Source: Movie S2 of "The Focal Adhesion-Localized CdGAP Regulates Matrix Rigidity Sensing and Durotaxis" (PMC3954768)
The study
The authors grow human U2OS osteosarcoma cells on fibronectin-coated silicone (PDMS) gels of different stiffness, soft (about 1 kPa) or hard (about 1 MPa). They use siRNA to deplete cdGAP, a focal adhesion protein that inactivates the GTPases Rac1 and Cdc42, and test whether it has a role in how cells respond to the stiffness of their surroundings.

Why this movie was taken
It is one of four random-migration movies (control or cdGAP siRNA, each on soft or hard PDMS). This one shows cells treated with non-specific control siRNA on hard PDMS. Cells were plated four hours before imaging, in serum-containing medium at 37°C. It is a single phase-contrast view with no fluorescent marker. One image every 10 min; 71 frames, so about 11.7 h if none are missing (the methods state 16 h of imaging). Playback is 10 frames per second. No clock or scale bar is visible in the first and last frames; scale not known.

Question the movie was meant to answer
What shapes do control cells take on a hard substrate, and how, if at all, do they move over time?

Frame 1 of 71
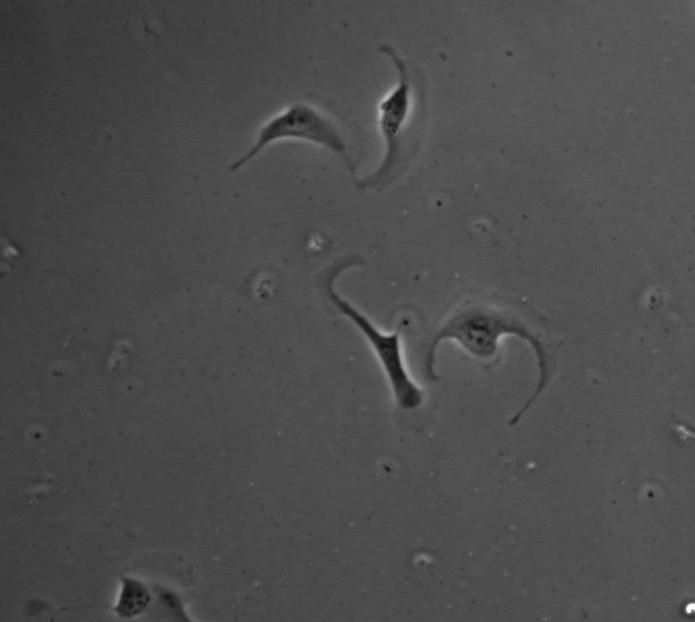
These U2OS cells are sarcoma cells that crawl singly by holding the fibronectin coat with integrins. Rac1 and Cdc42 drive actin polymerisation that pushes thin protrusions forward, new focal adhesions anchor them, and myosin II contraction pulls the body along and frees the rear. On a hard gel like this one, adhesions meet firm resistance, which in other adherent cells favours larger adhesions, stress fibres and spreading. cdGAP sits in those adhesions and turns Rac1 and Cdc42 off. These control cells should still have it, so the movie sets the baseline shape and movement against which its loss can be judged.

About four hours after plating, the cells are attached, spread and already asymmetric. Two are arched, with a convex side opposite a smooth concave edge drawn between narrow ends. That edge is probably held by contractile actin between end adhesions. The arched cell on the right and the upright cell above carry a faint, thin lamella along their convex side, a likely front. The central cell is a narrow spindle with a curved, fanned end, perhaps pulled between two competing protrusions. Cells are sparse, although the upper two nearly touch at their tips, so most have free substrate around them. The shapes suggest polarity, but one frame cannot show whether or which way they move.

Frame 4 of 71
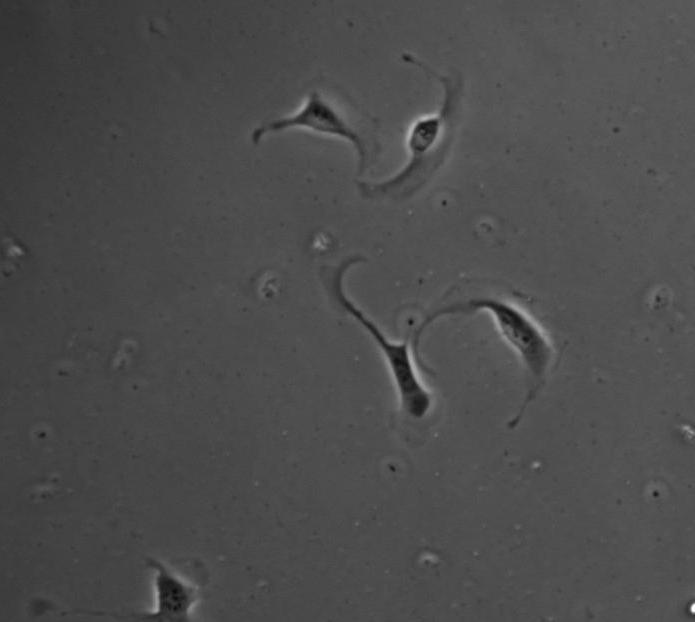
The cells are migrating, and their ends release at different times. The upright cell supports the earlier guess about its front: its convex lamella advances into free substrate and its body follows, while the lower end stays anchored and the upper end draws in as a thin tail. Probably Rac-driven actin extends the broad edge while myosin tension keeps the rear concave. Its left neighbour pulls its outer tail inward and extends its other end to meet or nearly meet the upright cell's anchored tip.

The right arched cell flattens and spreads its convex lamella within about 10 minutes, then shifts its body toward one arm and narrows. Both arm tips barely move, so this is redistribution between firm adhesions more than net travel, and one arm is drawn out thin. The bottom cell advances too, trailing a long thin process. The central spindle hardly moves, which fits opposing ends pulling against each other.

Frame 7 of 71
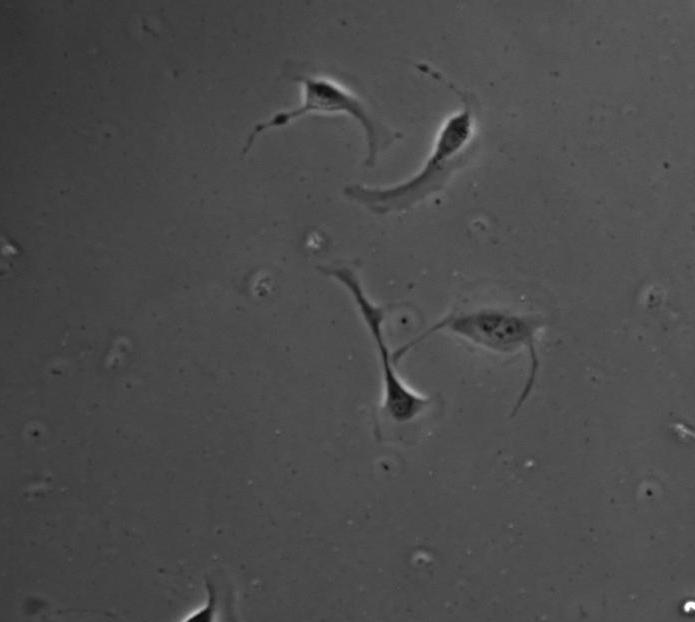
The cells keep migrating, mainly by resolving competition between their ends. The central spindle, nearly stalled before, now tips the balance: one prong of its fanned upper end collapses into a thin hook and disappears. Its body then shifts away, and the opposite end widens and sends out new points. The upper tip still holds, so release is only partial. A swelling travelling along the upper process is probably cytoplasm drawn in behind it.

The upper pair draw their rears out into beaded threads whose tips hold or slip only slowly, as expected when myosin pulls the body forward faster than tail adhesions let go. The upright cell's body moves toward its thinning tail while its lower lamella keeps extending. Its neighbour advances away, opening a gap between them, so any contact was brief.

The right cell reverses its earlier shift: its body returns between the arms and flattens until its nucleoli show. One arm releases its curled end and straightens, probably under tension, close to the spindle's waist. The bottom cell is crawling out of view.

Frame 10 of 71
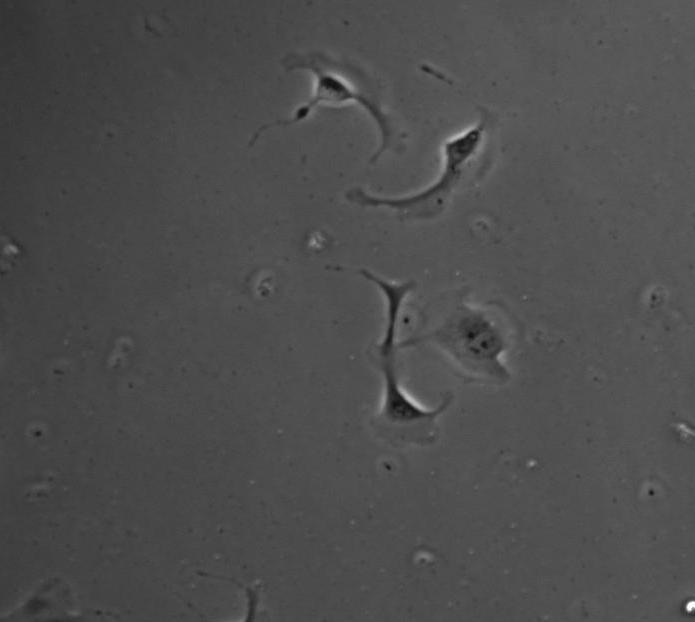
The cells are repolarising by building and giving up fronts locally, while their rears are stretched rather than freed. The upright cell's tail thins until a short beaded piece on the gel looks cut off as the body moves on, although a thread too fine to see could still join them. Adhesion at the tail probably outlasts the thinning membrane. Its left neighbour's tail is also stretched: the tip stays put while a swelling slides toward the body and a lamella widens on the opposite side.

The right cell changes most. It loses its lower arm within 10–20 minutes, briefly forms a concave rear facing away from the spindle, then spreads a thin lamella on that side too. Such quick reversal suggests Rac activity is not yet confined to one front. Its thin arm still reaches the spindle's waist.

The spindle fans out a lower lamella, while its old upper tip thins to a thread. The swelling on its upper process sprouts a side branch, so it was probably also a protrusion site, not merely cytoplasm being drawn in.

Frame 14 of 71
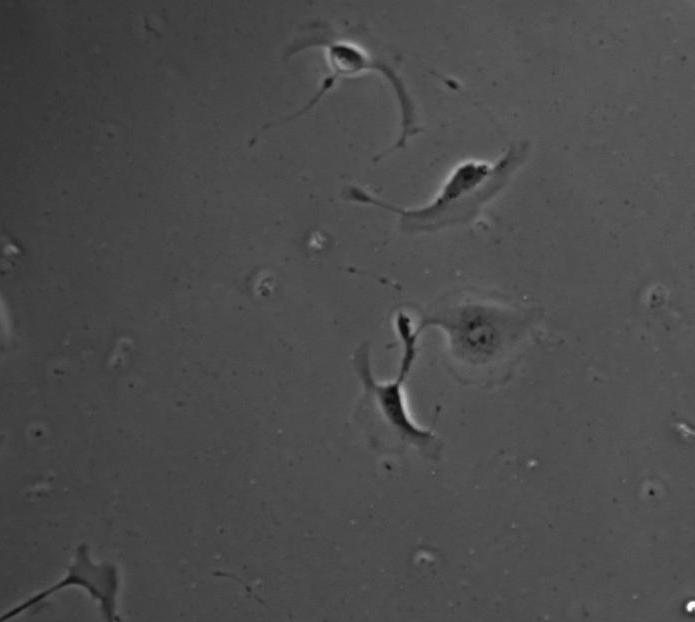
The cells are now pulling against rear attachments that give way abruptly. The spindle's upper process collapses its fork, stretches straight and thin for about 30 minutes, then lets go within a single 10-minute interval. It recoils into a knobbed end and leaves a beaded strand on the gel, suggesting stored myosin tension exceeded what its adhesions could hold. Its body meanwhile extends a new arm and faint lamella on the side away from the right cell, whose thin arm still touches the process and may be tugging it aside. The right cell again forms a concave edge, then spreads.

The upright cell advances sideways behind a lamella along its whole convex edge, while its left arm thins to a stalk with an anchored knob. Its stranded tail bead slides toward the cell along a thread that is now faintly visible, so this tail is still tethered and is being drawn in. The left neighbour's tail keeps stretching from its fixed tip as the body moves off. A new fan-fronted cell with a long tail crawls in at the lower edge.

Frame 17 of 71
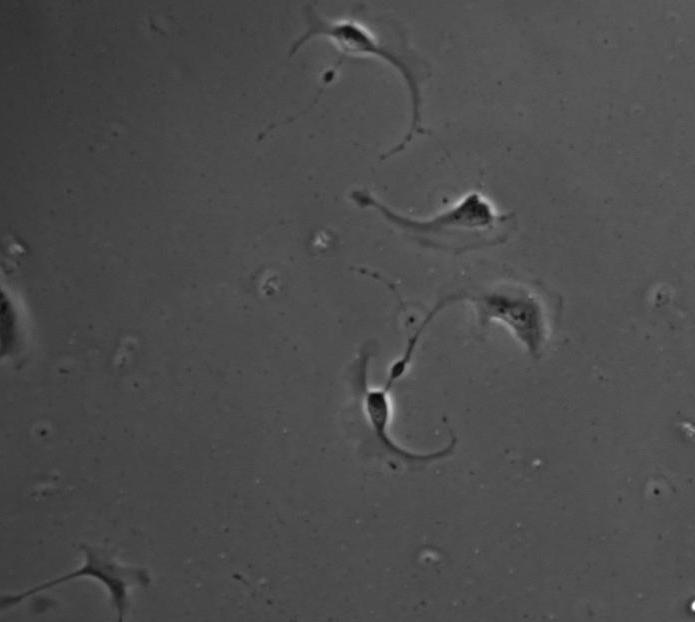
The cells are now clearing their rears, and shape change becomes net movement. The right cell gathers its flattened body into a crescent within 10–20 minutes, and its nucleus moves away from the spindle. Its concave rear faces the spindle and a thin lamella leads away, while the arm still touching the spindle's process stretches into an arc. It has not yet respread behind; probably contraction at the rear is holding Rac-driven protrusion to one side for now.

The upright cell's rear arm recoils into a knob within 10 minutes and is then absorbed as the lamella advances. The stranded bead vanishes at the same step, so it was probably tethered and reeled in. By contrast, its left neighbour moves off and the tail swelling stays behind, joined only by a faint thread.

The spindle draws its knobbed process toward its body and lengthens its lower arm into a curve. A faint thread still links its abandoned strand to a bead near the process, so that earlier release was incomplete.

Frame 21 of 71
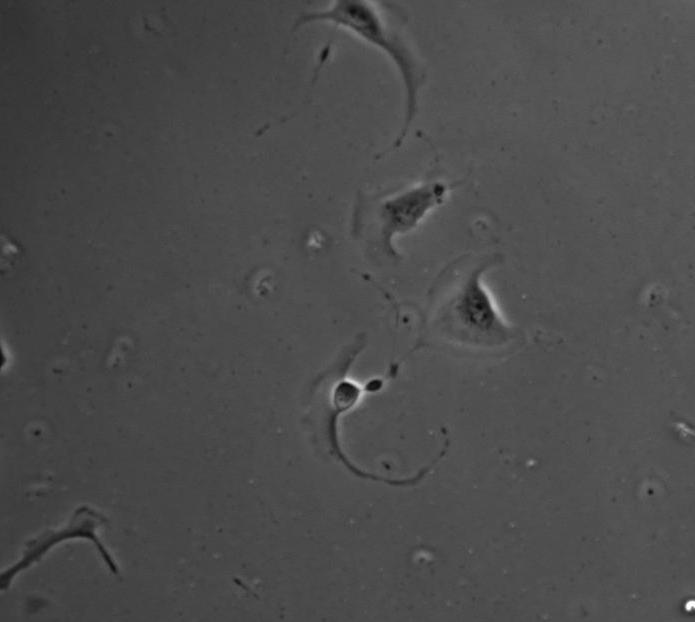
Two cells reverse polarity. The right cell's concave rear respreads within about 10 minutes. Over the next 10–20 minutes a new concave edge forms on the opposite side, while a broad lamella spreads toward the spindle. The arm that reached the spindle widens into this lamella, leaving only a faint thread. Probably Rac activity and myosin contraction have swapped ends, with the existing adhesive arm giving the new front a foothold.

The upright cell also turns: its knobbed arm shortens and merges into a new lamella, while a concave rear develops facing the right cell. Their edges come close around this time, so contact could have triggered its turn, but I cannot confirm that they touched.

The spindle's body compacts and shifts behind a faint lamella as its lower arm stretches thin from an anchored tip. The thread to its abandoned strand persists, now clearer. The lower cell folds its fan into an arch and advances. The left neighbour's body reaches the upper edge of the field, but its arms stay in view, still attached to the gel, and its tail swelling remains behind.

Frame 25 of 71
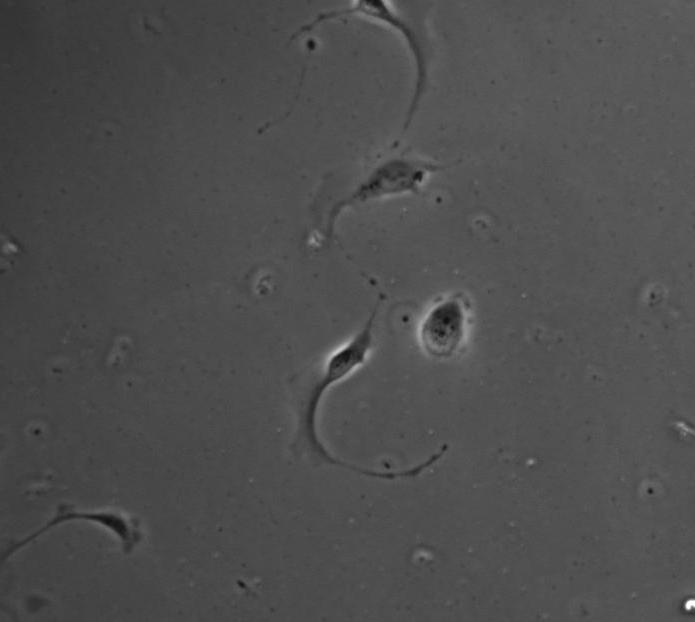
The right cell withdraws its adhesive arms and rounds up, erasing the polarity it had just rebuilt. Its lamella narrows over 20 minutes, leaving a two-armed crescent. Both arms collapse within the next 10 minutes, and one frame later the cell is a thick oval with small tips at its margin. This could be the start of mitosis, when in other cells adhesions disassemble and the cortex stiffens. Dark bodies, probably nucleoli, remain visible and no chromosome plate shows, so a contractile collapse is equally possible.

The spindle absorbs its knobbed process as the right cell lets go, then extends a tapered arm along its old strand. What I called abandoned was therefore still usable, probably as a tether or adhesive track.

The upright cell advances, lengthening its lower arm behind a faint lamella while its rear, facing the right cell, stays concave. The lower cell retracts its side leg into a knob, then spreads a small fan there, pulling a thinning tail.

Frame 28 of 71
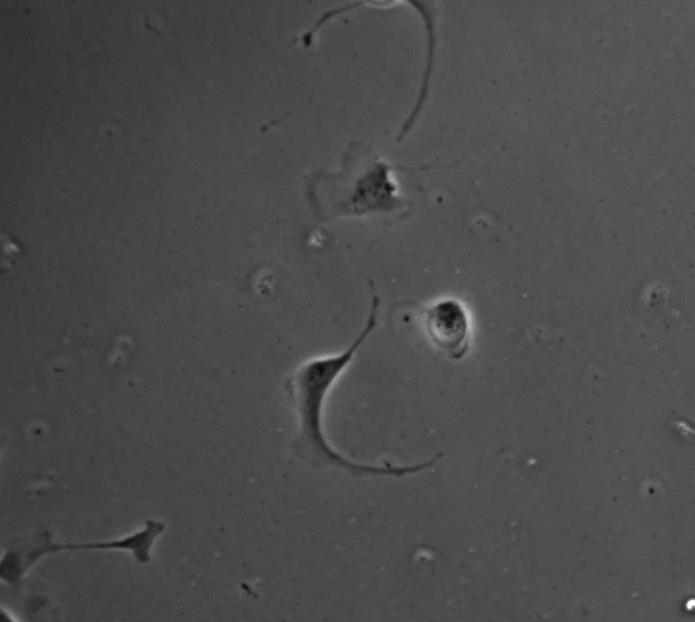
The cells are turning tension into crescents with one broad front. The spindle shifts its body into its curved lower arm, whose tip stays anchored, and widens against a faint lamella on its convex side. Its opposite edge is smooth and concave, probably because contractile actin spans the two anchored ends. The upper process first fills, then thins as the body passes.

The upright cell loses its lower arm within 10 minutes, then spreads a broad, ruffled lamella on the same side over the next 20. Its rear thickens and leaves fine threads, so the front widens as attachments behind give way.

The right cell stays round, with small projections changing place around its margin and then a lobe below, so it keeps some contact with the gel. Dark bodies, probably nucleoli, still show and no chromosome plate or division appears. Rounding ahead of mitosis and failed attempts to choose a front both remain possible.

The left neighbour, now the upper-edge cell, rejoins its own tail swelling: the arm on that side reaches the bead within 10 minutes and starts to pull it in, while the thread's far end stays on the gel. The lower cell straightens into a taut stalk with a forked end.

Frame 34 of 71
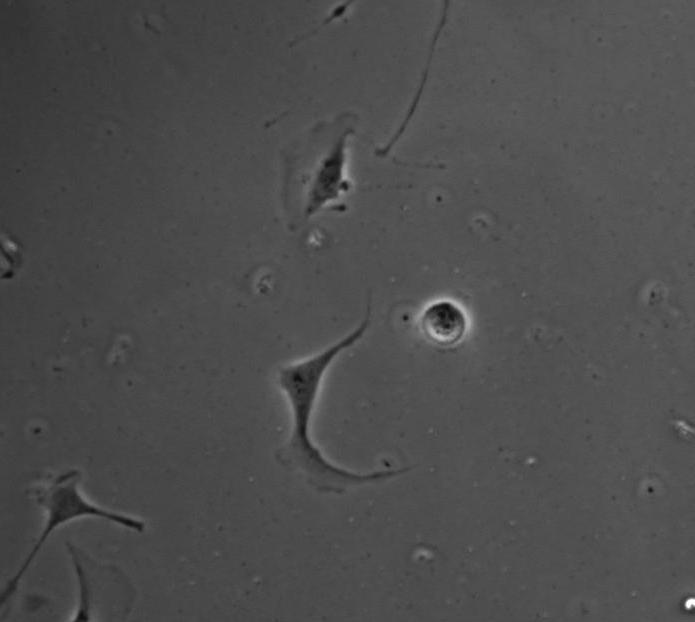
The cells are consolidating fronts while clearing their rears, but only the upright cell travels steadily. Its lamella advances away from the right cell as its body narrows into a band across the direction of travel. At the rear, a short arm collapses over about 20–30 minutes, leaving a stub, a dark bead and fine retraction fibres, probably because adhesions outlast the contracting membrane.

The crescent, formerly the spindle, gathers its upper tip into a bead and absorbs it within about 50 minutes, leaving a thread, while its lower tip shortens. Its front then splits into a pointed corner and a fresh lower lamella with a waist between, so two protrusions may again be competing.

The right cell absorbs its lobe and becomes a smooth, bright-haloed sphere. This fits mitotic rounding, although its outline has not shrunk, dark bodies still show inside and no chromosome plate is visible.

The lower cell collapses its fork into a blunt arm as its body fills the former stalk junction and ruffles there, showing a change of front. A lamella-bearing cell enters below it.

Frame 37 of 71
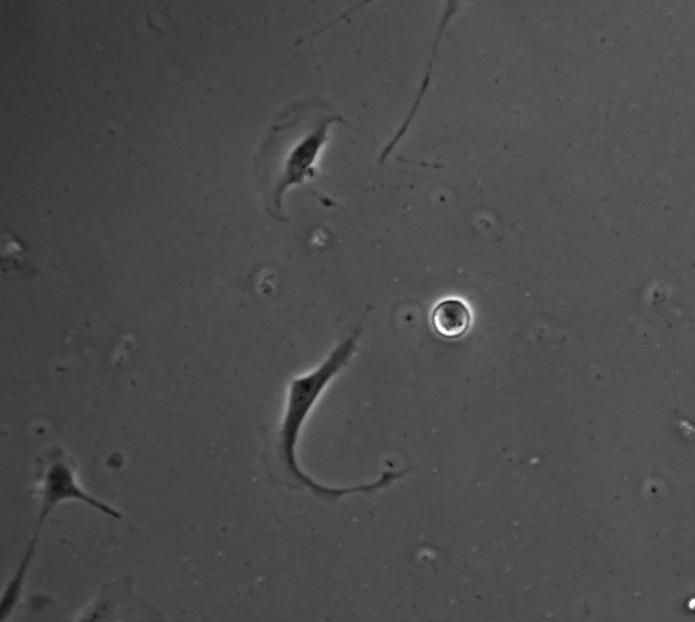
The upright cell keeps its polarity: its lamella fans farther forward and the body follows, while the rear stub stretches to a thread because its dark bead stays almost fixed on the gel. Front protrusion therefore continues before the rear adhesion releases. The lamella also reaches, and appears to pass over, an old strand lying ahead.

The crescent eases its competing fronts. Its pointed corner draws in, the lower lamella narrows, and the waist smooths into one curve. In the last 10 minutes its upper arm thickens, probably with cytoplasm shifting that way, while the anchored lower arm thins and bulges near its tip.

Only in the last 20 minutes does the round cell shrink, by about a quarter in outline, and gain a sharper, brighter rim, so it is rounding up taller. If this is mitosis, entry probably comes now rather than at its first rounding about two hours ago. Without a visible plate, detachment or death remains possible.

The lower cell gathers its body behind a ruffling edge and shortens its thinning side arm. The cell below withdraws within 20 minutes, then respreads a faint lamella.

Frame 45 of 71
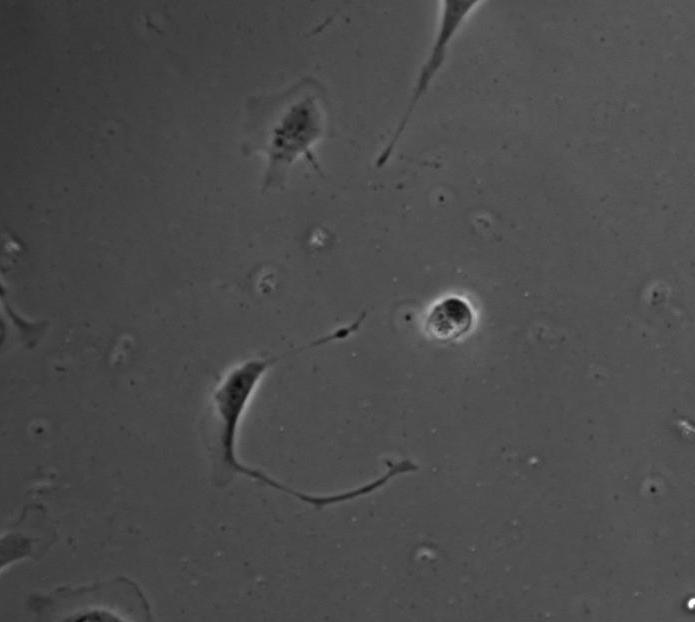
The round cell divides: one sphere becomes two daughters within 10 minutes, confirming mitotic rounding and ruling out the detachment or death I had left open. An actomyosin ring probably made the cleft, with anaphase falling between frames. The cleft comes more than two hours after the cell first rounded but only 10–30 minutes after it became a compact sphere. Other U2OS cells take about 35 minutes from round-up to chromosome segregation (PMC4171625), so the long loose rounding probably preceded mitosis. Over the next 70 minutes the daughters press together and lose much of their bright halo, suggesting they are flattening as adhesion resumes, but they have not spread or separated.

The crescent first shifts its body into the upper arm, away from its bend. A lamella then fans out at the bend, and by about 40 minutes later the body has slid back toward it. The upper arm drains to a beaded thread while both tips hold, so the new front probably redirected the body against lasting rear anchorage.

The upright cell reels in its rear bead, leaving a short spike, then flattens with faint lamella around much of its margin, loosening its polarity. The upper-edge cell's body moves back into view along its anchored arm.

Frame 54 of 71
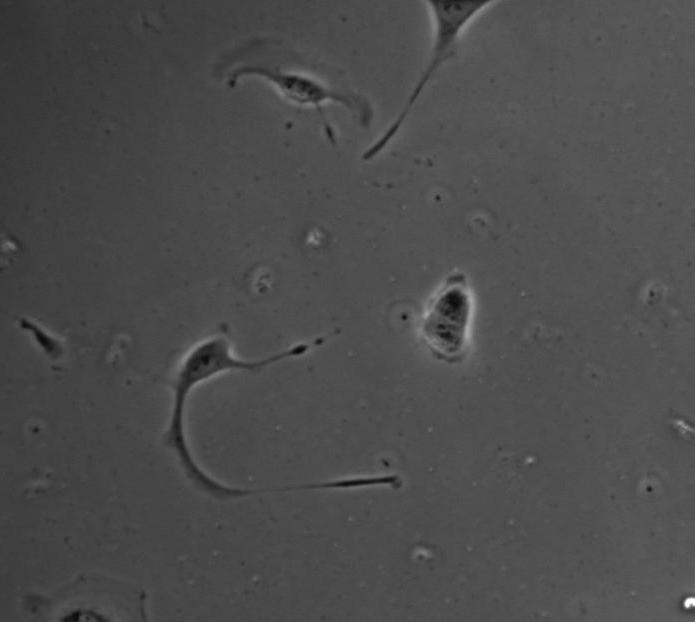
The cells are rebuilding polarity while old anchorage yields unevenly. The upright cell, recently spread on all sides, forms a crescent within about 20 minutes. Its broad lamella advances away from the dividing pair, and a concave rear opens between trailing legs. One leg thins to a thread, then recoils into a hooked knob, probably under myosin tension; a rear spike persists.

The crescent advances its bend with small ruffles, so the new front is pulling the middle outward. Its lower arm loses its curve over 20–30 minutes and becomes taut as its forked tip slips back a short way and then holds again, probably on new or surviving adhesions. The body ends up near the upper arm, whose beads and tip are drawn inward, so this anchorage is loosening rather than fixed.

The daughters lengthen along their shared axis and extend thin flaps at opposite outer ends, which supports renewed adhesion, though they remain together. At the left edge, a cell's process is left as an apparently isolated fragment within 10 minutes; a fine tether could still be hidden.

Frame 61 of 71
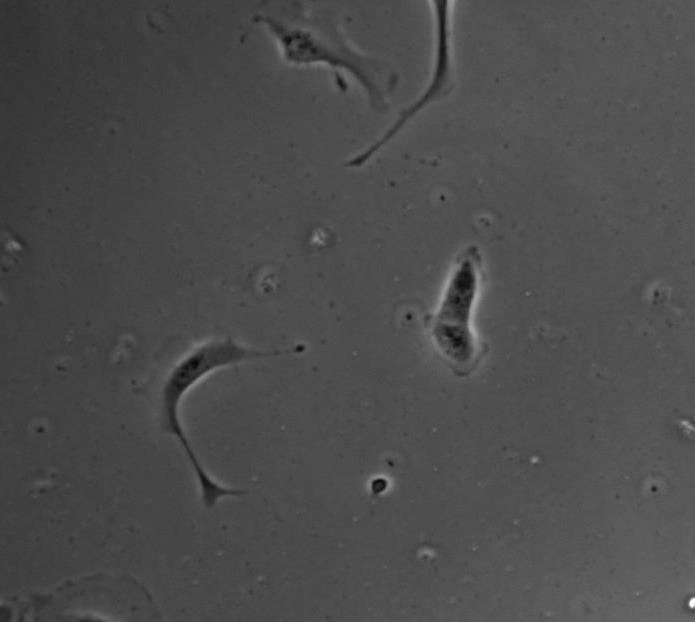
The crescent frees itself by breaking its rear instead of peeling it off. Its taut lower arm snaps within 10 minutes, leaving the outer piece on the gel. That piece shortens for 20 minutes, then rounds into a bead, so it probably sealed its membrane and kept working actomyosin. With that anchor lost, the crescent gathers its body into a thicker arc, absorbs the beads of its upper arm and sprouts a small fan on its lower stump.

The left-edge fragment was probably not isolated as I suggested: it compacts and slides out of view, as if reeled in by an unseen tether, although independent crawling is possible. The upright cell likewise takes up a nearby rear bead and shortens its spike as its lamella advances.

The daughters stretch in opposite directions, and a clear boundary and waist emerge between them. Their outer flaps probably pull on renewed adhesions, but the pair has not parted. The upper-edge cell's body leaves while its arm, still anchored, grows a pointed foot.

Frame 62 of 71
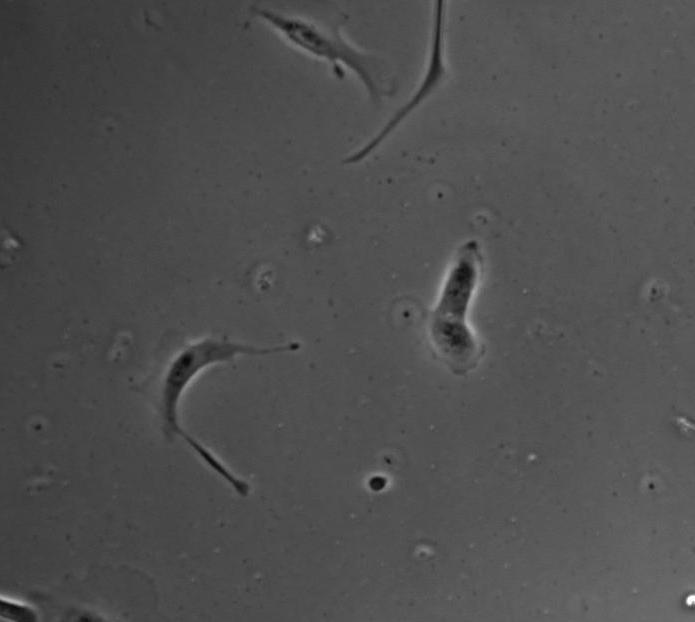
The crescent loses one of two competing anchors on its lower stump, and tension straightens the arm onto the other within 10 minutes. The fan's outer corner lets go, while its side point, on the side facing the snapped-off piece, stays almost where it was and becomes the arm's only tip. The arm now runs straight from body to tip and is thicker along its middle, probably because the freed fan's cytoplasm has been drawn into it. I called that fan a sprout, but it was also working as anchorage, so the crescent is not yet free at this end. Its upper tip barely moves. The detached piece stays a compact bead.

The lower daughter flattens and widens its thin margin, while the pair bends at its waist without parting. The upright cell slims and its rear spike shortens further. The upper-edge cell's arm narrows toward its departing body, probably draining, while its foot holds.

